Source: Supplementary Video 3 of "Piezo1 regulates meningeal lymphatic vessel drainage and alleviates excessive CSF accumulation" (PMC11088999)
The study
The authors change Piezo1 activity in mouse lymphatics, genetically or with Yoda1, a small-molecule Piezo1 agonist, and test lymphatic development, function and cerebrospinal fluid drainage.

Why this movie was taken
It is the third of six recordings of one collecting lymphatic vessel, from the flank skin between the axillary and inguinal lymph nodes of a mouse (genotype not stated). The vessel was excised, cleaned, mounted on two glass pipettes and held at an intraluminal pressure of 3 cmH2O in a bath described as 37 °C. The earlier recordings show it in Krebs buffer alone and right after Yoda1 was added; here it has had 5 min of Krebs buffer with 2 µM Yoda1. Single panel, greyscale transmitted-light view on an inverted microscope, with no fluorescent marker described. The methods give camera recording at 30 Hz to track inner diameter; the movie's playback rate, duration and scale are not stated, and no clock or scale bar is visible in the frames shown.

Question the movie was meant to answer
What are the diameter and contractile activity of the vessel after 5 min in Yoda1?

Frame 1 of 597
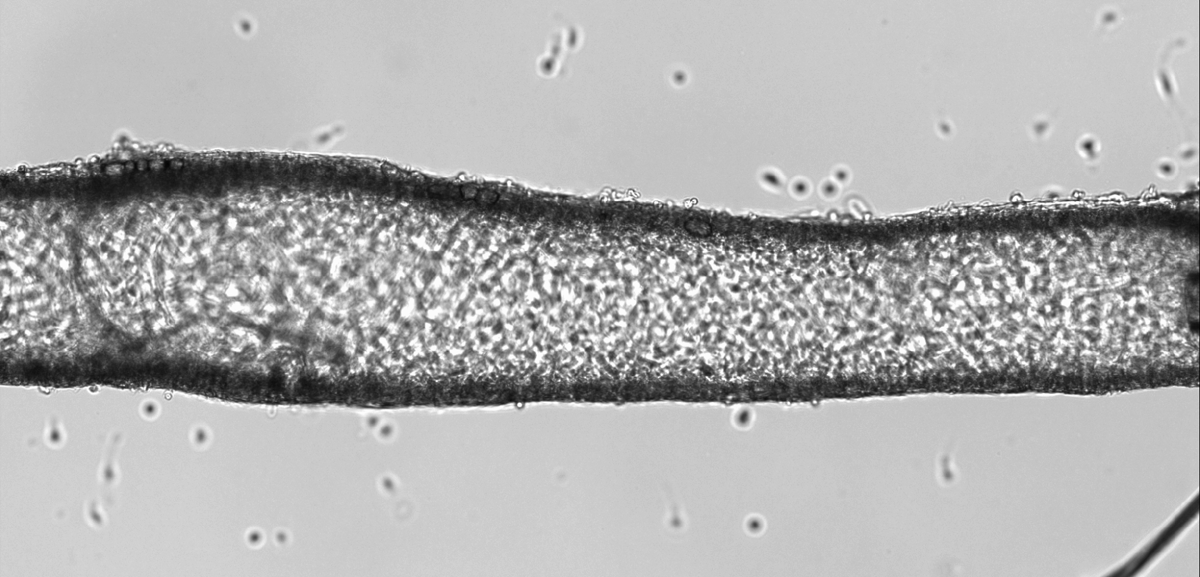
This is a collecting lymphatic, a tube that pumps lymph toward the nodes. An endothelial lining senses flow and pressure and forms one-way valves, and the lymphatic muscle around it contracts rhythmically. In other work, pacemaking in the muscle fires action potentials, L-type channels admit calcium, and gap junctions carry the contraction along the segment; between beats, the vessel refills at a diameter set by pressure and muscle tone.

The pipettes hold pressure at 3 cmH2O, so Yoda1 can activate Piezo1 without an imposed pressure change. Piezo1 is a cation channel, and the outcome depends on which cells respond: endothelial calcium entry could release nitric oxide and relax the muscle, whereas depolarised muscle could gain tone or beat faster. Whole-vessel diameter alone cannot tell these apart.

After 5 min in Yoda1, the vessel is open and pressurised, with a continuous lumen between two dark wall edges. Curved lines crossing the lumen in the wider part toward one end are probably valve leaflets in their sinus. The vessel tapers gently beyond it, with no tight constriction. The mottling probably combines wall texture with cells in the lumen. One frame cannot show whether this is a filled diastolic state, partial tone or a moment within a beat.

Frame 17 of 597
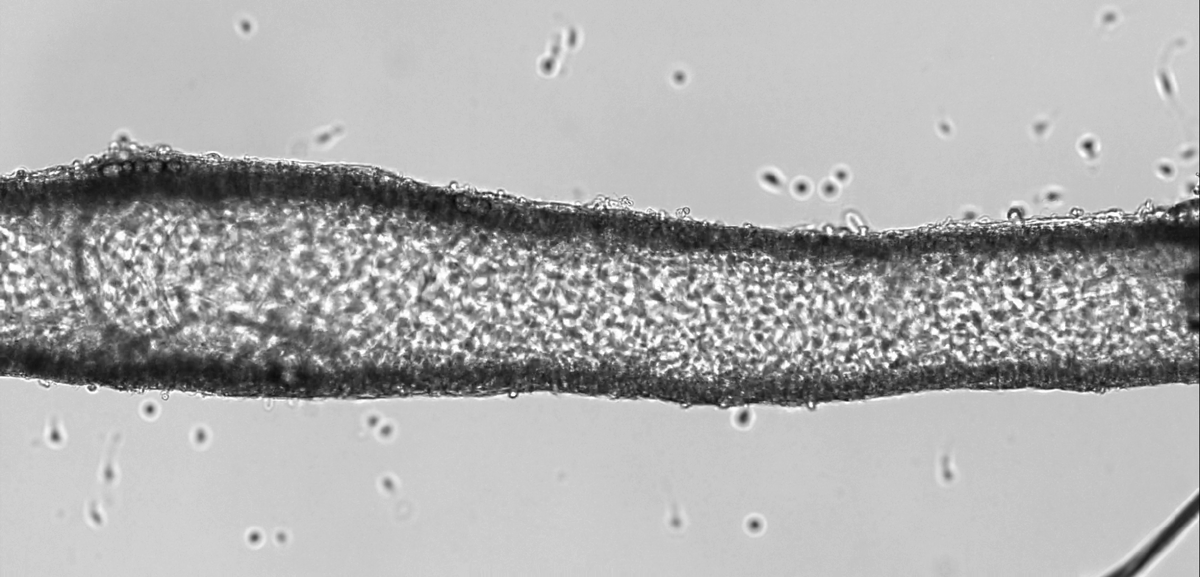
The lymphatic muscle has begun a phasic contraction, so after 5 min of Yoda1 this vessel can still generate coordinated beats. The vessel holds steady through about frame 9, then narrows quickly by frame 17. The lumen shrinks and both dark wall bands broaden, as expected when circumferential muscle shortens around a nearly constant wall volume. The first frame therefore now reads as a relaxed, filled state before a beat.

The segment away from the valve shifts by about frame 12, while the wall near the valve hardly moves until slightly later. This hints that excitation is spreading toward the valve, probably by gap-junction coupling between muscle cells, though the frames are too sparse to fix its direction. The lower wall also bows outward locally, so part of the movement is bending rather than narrowing.

The narrowing is modest so far and may not have peaked. The leaflet-like curve persists, but whether the valve is open or closed is unclear.

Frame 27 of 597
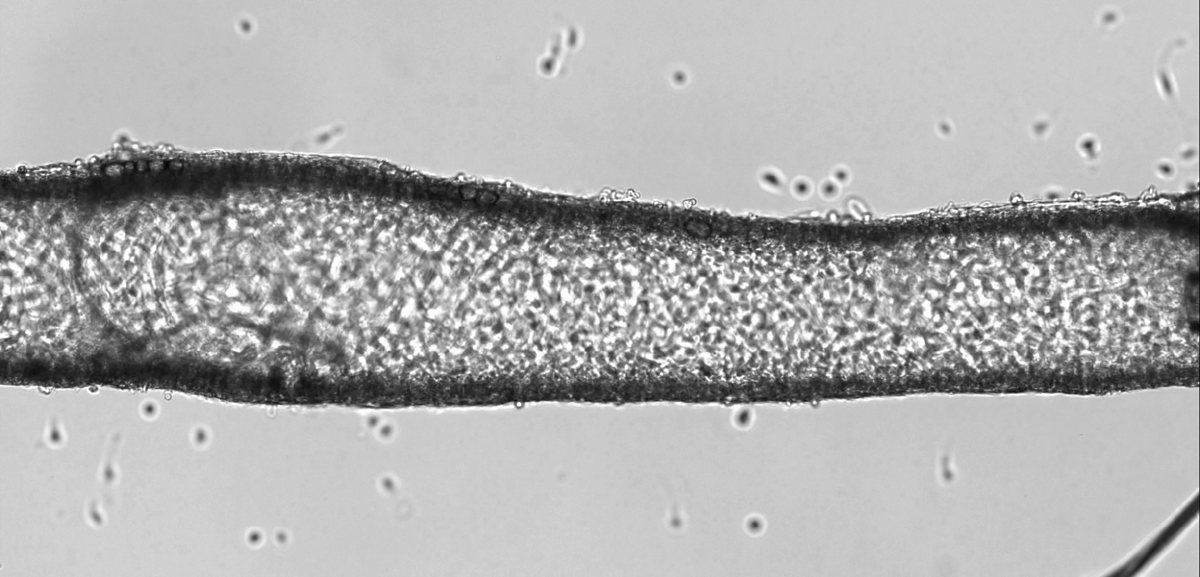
The lymphatic muscle relaxes and the vessel refills, so this was a brief, partial beat rather than a sustained constriction. Through about frame 19 the segment stays narrowed. It then widens quickly, nearly completing its recovery by frames 22 to 24, and holds through frame 27. The lumen broadens, the wall bands thin and the bowed lower wall straightens, as expected when circumferential tension falls and the imposed pressure re-expands the tube.

Underneath, the muscle cells are probably repolarising: L-type channels close, calcium is cleared and myosin is dephosphorylated. Reopening the tube needs no active dilation, because pressure from the pipettes suffices.

The contraction peaked near frame 17, with the inner diameter down by about 15%. Volume scales with diameter squared, so that expels roughly a quarter of the segment's contents. In this vessel's own Krebs recording the beats narrow it by about 20%, so contraction is weaker in Yoda1 but far from lost. Endothelial nitric oxide damping the muscle would fit, though diameter alone does not show it. The leaflet line persists without a clear opening or closing.

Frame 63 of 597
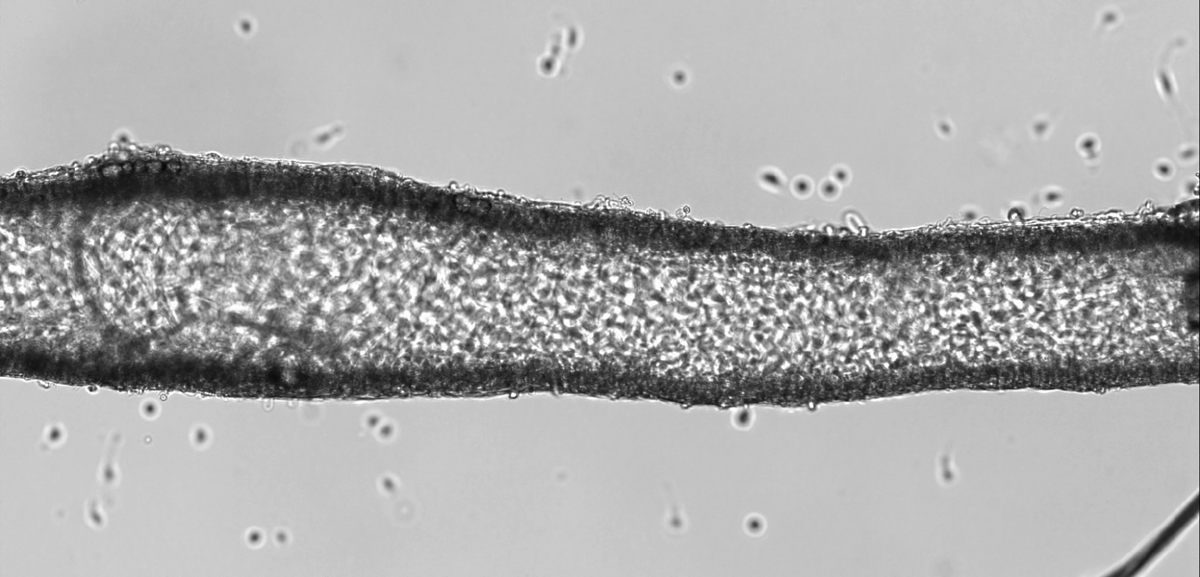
The lymphatic muscle holds a long relaxed phase and then fires a second beat, so the pump is cycling repeatedly after 5 min of Yoda1. The vessel keeps its filled diameter through about frame 51, with no visible creep in tone. In other work, pacemaker muscle cells depolarise slowly during this quiet phase, through calcium release and Ano1 chloride current, until an action potential fires; diameter would not reveal this.

By frame 57 the end farthest from the valve has begun to narrow while the wall nearer the valve is still relaxed. By frame 63 the whole segment has narrowed, its wall bands are thicker and the lower wall bows outward again. The first beat showed the same order, which strengthens the case for conduction toward the valve from a pacemaker at or beyond that far end.

The beats begin roughly 45 frames apart, and the lumen again stays wide. The leaflet line shows no clear opening or closing.

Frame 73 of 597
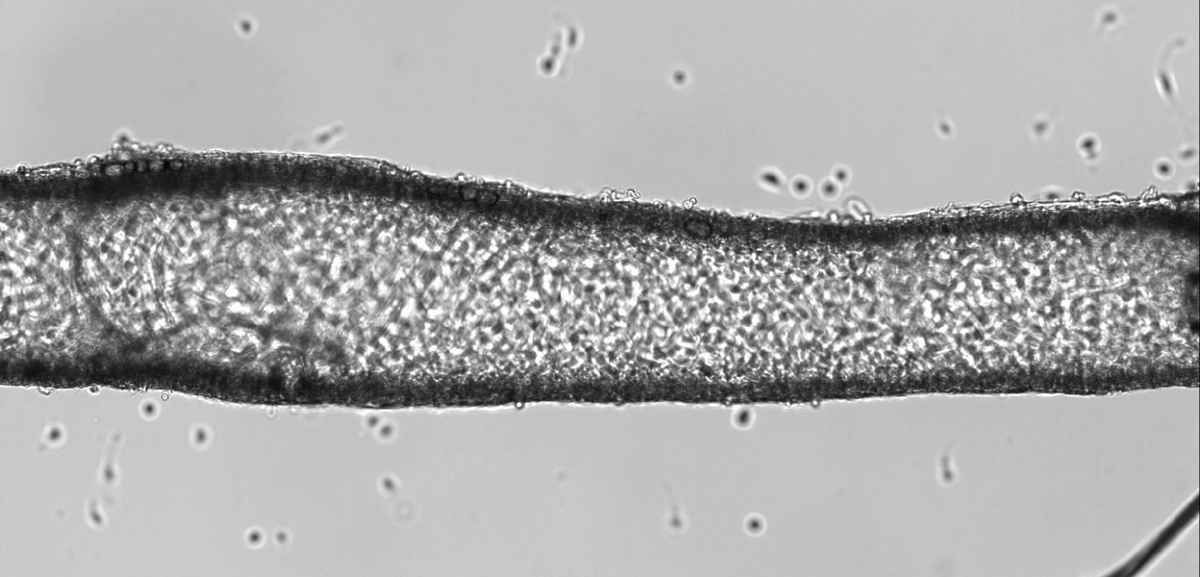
The lymphatic muscle releases its second contraction and the pipette pressure refills the vessel, completing another full pump cycle in Yoda1. Near the sinus the narrowed state persists through frame 65, while the end farthest from the valve has begun to ease by about frame 64. Most of the recovery is over by frame 69, and little changes through frame 73. The dark wall bands thin as the lumen widens. This abrupt release resembles the first beat's, which fits a brief calcium transient that ends promptly in both cases.

The far end regains half its diameter about one and a half frames before the wall near the sinus, so relaxation follows the same path as contraction, as expected if each stretch of muscle has a transient of similar length.

During the beat one stretch of the lower wall really does bow outward by a few per cent of the vessel's width while the opposite wall moves in and its neighbour toward the valve is drawn inward. The tube therefore bends as well as narrows. The leaflet line stays in place, without resolvable valve motion.

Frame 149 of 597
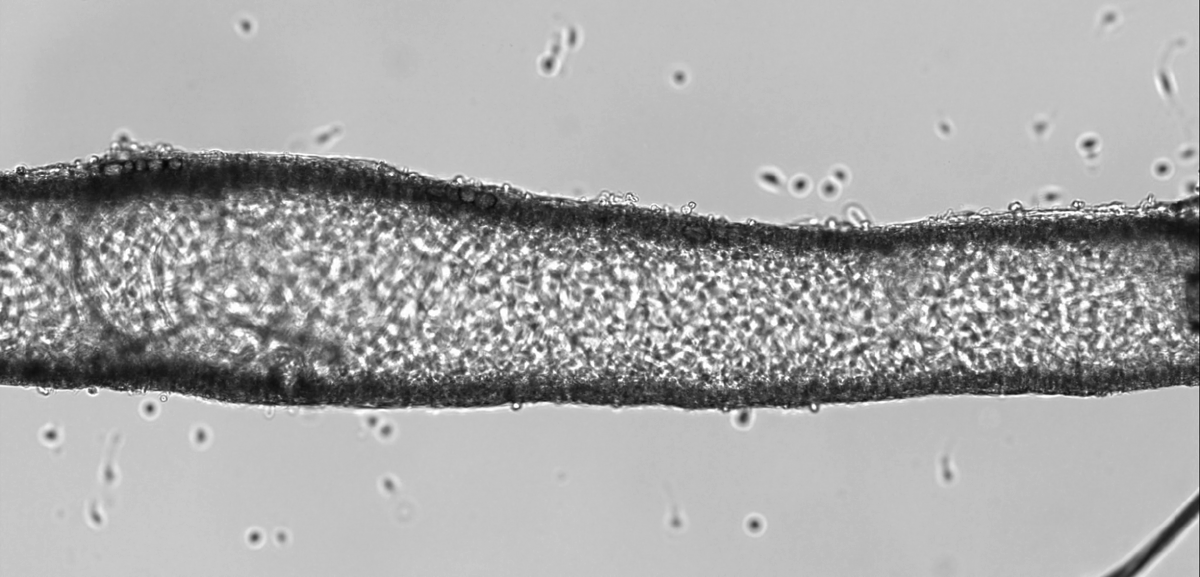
The lymphatic muscle completes a third and a fourth beat and starts a fifth, so the pump speeds up in Yoda1. The segment rests at its filled diameter through frame 98, begins to narrow near frame 102, is smallest around 108 and has refilled by about 115. It narrows again from about frame 126, is smallest near 132, and is almost open by 136. By frame 149 the walls farthest from the valve have moved inward again, while the sinus wall has hardly moved.

The earlier interval of about 45 frames is thus followed by two of only 22 to 24. Pacemaker muscle cells probably reached threshold sooner, or a second site fired. The conduction order supports a changing site: at the third beat the wall nearest the valve leads by about a frame, whereas the fourth and fifth start at the far end, like the first two.

The closely spaced fourth beat narrows the lumen slightly less, about 13%, perhaps because calcium stores or excitability had less time to recover. Resting diameter between beats is unchanged, so tone is not ratcheting up. In Krebs buffer this vessel beats every 11 to 15 frames, so even these closest beats are slow. The leaflet line shows no clear opening or closing.

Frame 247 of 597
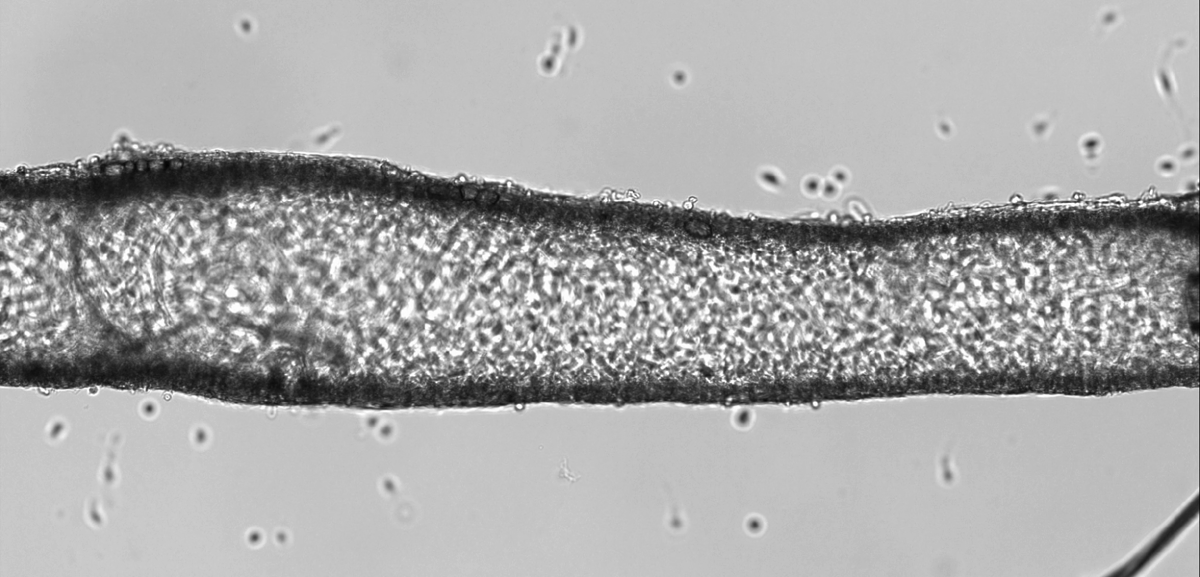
The lymphatic muscle finishes the fifth beat, fires a sixth and then falls silent, so pumping in Yoda1 continues but with a markedly irregular rhythm. The segment is refilled by frame 165. It begins to narrow near frame 175, is fully narrowed at about 181 to 182, with both walls drawn inward including the lower wall next to the sinus, and the lumen is open again by frame 198. This beat begins about 27 frames after the fifth, so three short intervals have now followed in a row, and each of these beats again starts at the end farthest from the valve. Repeated early firing from that end would fit a pacemaker there that depolarises faster for a while.

From frame 198 to 247 the vessel then stays at its filled diameter throughout, with no contraction. This is a real pause, as if the pacemaker muscle stopped reaching threshold after the short run. Its cause is not visible.

Each return to the same filled width argues against a gradual build-up of tone, or a progressive dilation, over this interval.

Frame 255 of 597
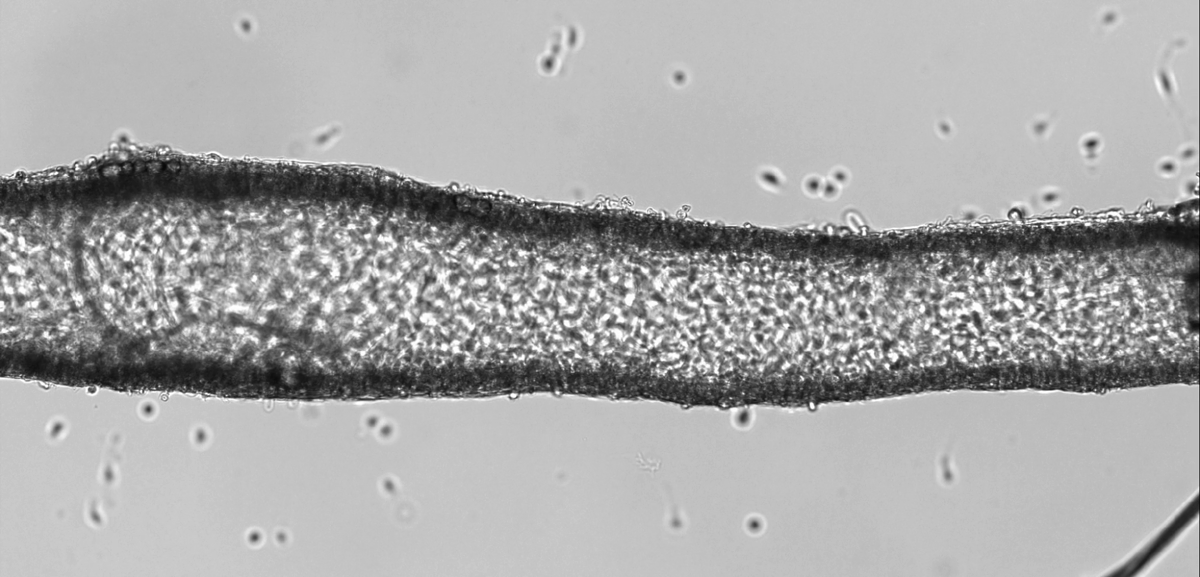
The lymphatic muscle fires another contraction from the filled state after a long pause, so pumping in Yoda1 continues without an apparent loss of strength. The vessel is still relaxed at about frame 247. By frame 250 the middle and far end have narrowed, while the lower wall beside the sinus follows slightly later and is drawn well inward by frame 255. The wall bands thicken throughout, as in earlier beats, and the inner diameter falls by about 14%.

This onset again favours excitation spreading toward the valve, probably through gap-junction-coupled muscle, with each stretch shortening as calcium enters it. A slower mechanical response in the sinus wall could produce some of the same delay.

The previous beat began near frame 175, so the interval is about 73 frames, three times the short ones just before it. The vessel stayed open throughout, so the pacemaker really did pause. A run of closely spaced beats followed by silence might reflect after-effects of that run, such as hyperpolarisation or store depletion, but this is a guess. The leaflet curve remains visible without clear opening or closing.

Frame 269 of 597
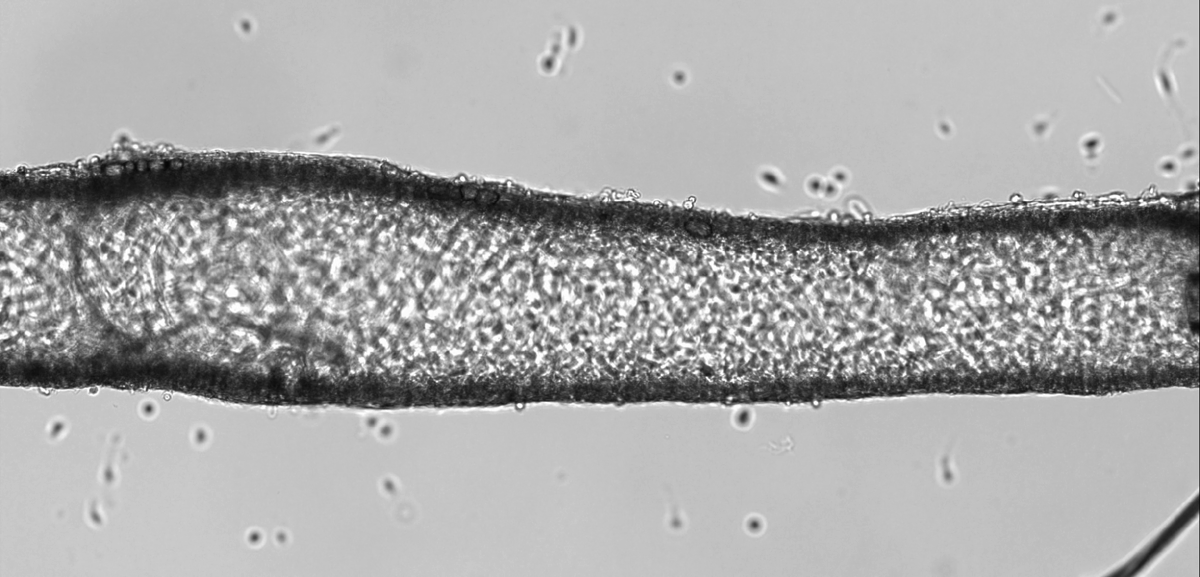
The lymphatic muscle ends this beat promptly and the pipette pressure refills the vessel, so the contraction that began near frame 248 lasted only a little over 10 frames, like the earlier ones. The segment is still narrowed, with thick wall bands, at frame 257. By frame 260 most of the lost diameter is back, and the lumen stays near its filled width from 262 to 269. The end farthest from the valve reopens about a frame before the wall near the sinus, the same order as its contraction. The unchanged time course suggests that each action potential still delivers a similar calcium pulse, cleared at a similar rate, even though the interval between beats has varied. Yoda1 has therefore not, within this recording, turned phasic pumping into a sustained constriction.

While the walls are still, the mottled pattern also holds still, so it is probably mostly wall texture, or cells at rest, rather than lymph cells carried by flow. The leaflet line shifts only with its wall, giving no clear sign of valve opening or closing.

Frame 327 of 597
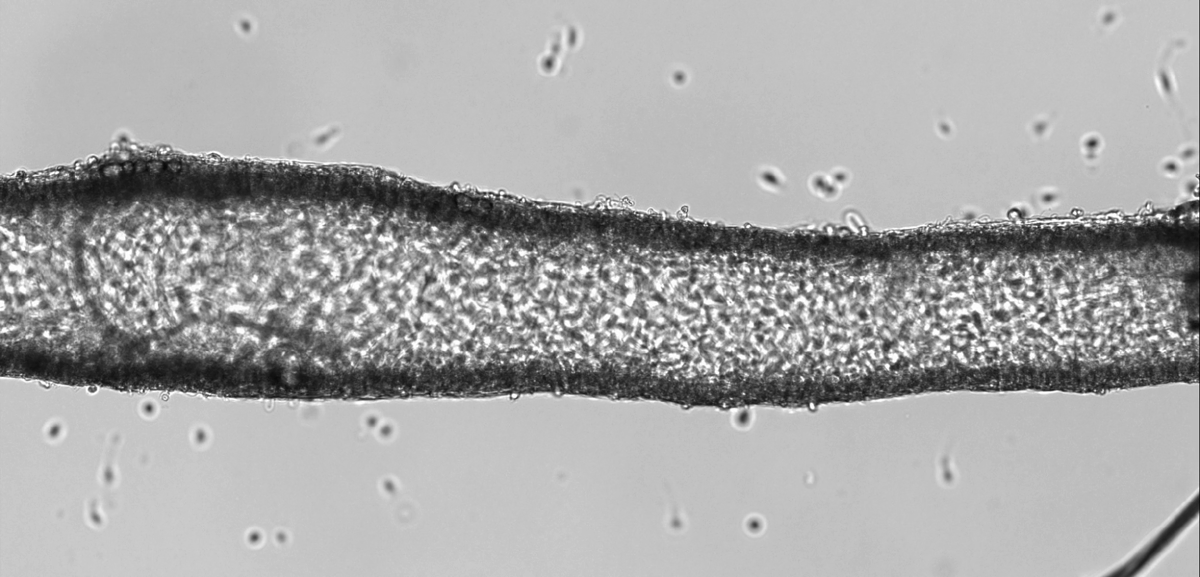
The lymphatic muscle rests through another long diastole and then fires a strong, segment-wide beat, so pumping in Yoda1 continues at a slow pace. The segment stays at its filled diameter in every view from 269 to 317. It begins to narrow near frame 321, and by frame 327 both walls have thickened and the lumen has narrowed along the vessel, including the lower wall beside the sinus. This time the far end does not lead: the wall nearest the valve moves at the same time or fractionally earlier. Excitation may therefore have started near the valve, or at both ends, as it seemed to at the third beat.

The interval from frame 248 is about 73 frames, as long as the pause before it and far longer than the short run of 22 to 27. The slow rate now spans two cycles.

The pacemaker muscle probably depolarises more slowly toward threshold. Endothelial nitric oxide after Piezo1 activation could do this, but so could spontaneous variability. The stable resting diameter shows no added dilation, and the narrowing, about 14%, resembles earlier beats, so rhythm has changed more than contractile strength.

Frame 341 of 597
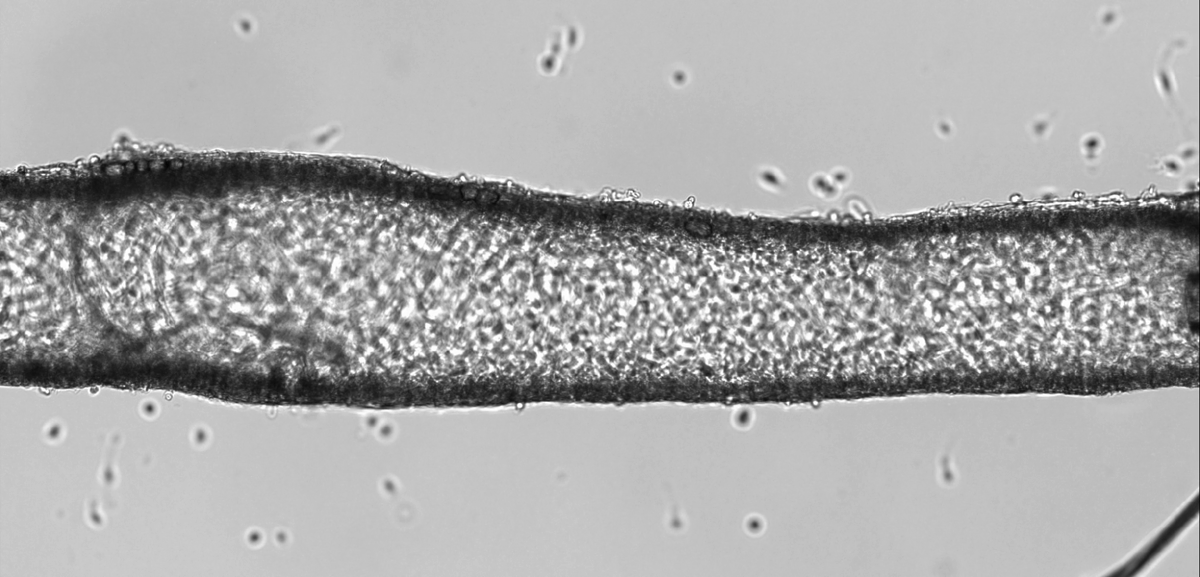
The lymphatic muscle lets go of this beat as promptly as the earlier ones, so the longer pause before it did not produce a prolonged contraction. The segment is still fully narrowed at frame 329. By frame 332 the walls have spread, the wall bands have thinned and the lower wall has straightened, with only slight further widening before diameter holds steady from about frame 336 to 341. The whole segment reopens too quickly to show which end relaxed first.

The beat began after frame 317, so it fits the usual 10 or so frames. The slower cycle has therefore lengthened almost entirely in diastole, which points to the pacemaker rather than to calcium clearance or myosin deactivation. In other work, nitric oxide slows lymphatic pacemaking, partly through potassium channels that hyperpolarise the muscle; Yoda1-activated endothelium could act this way here, but that is a guess. The valve leaflet line shows no clear opening or closing.

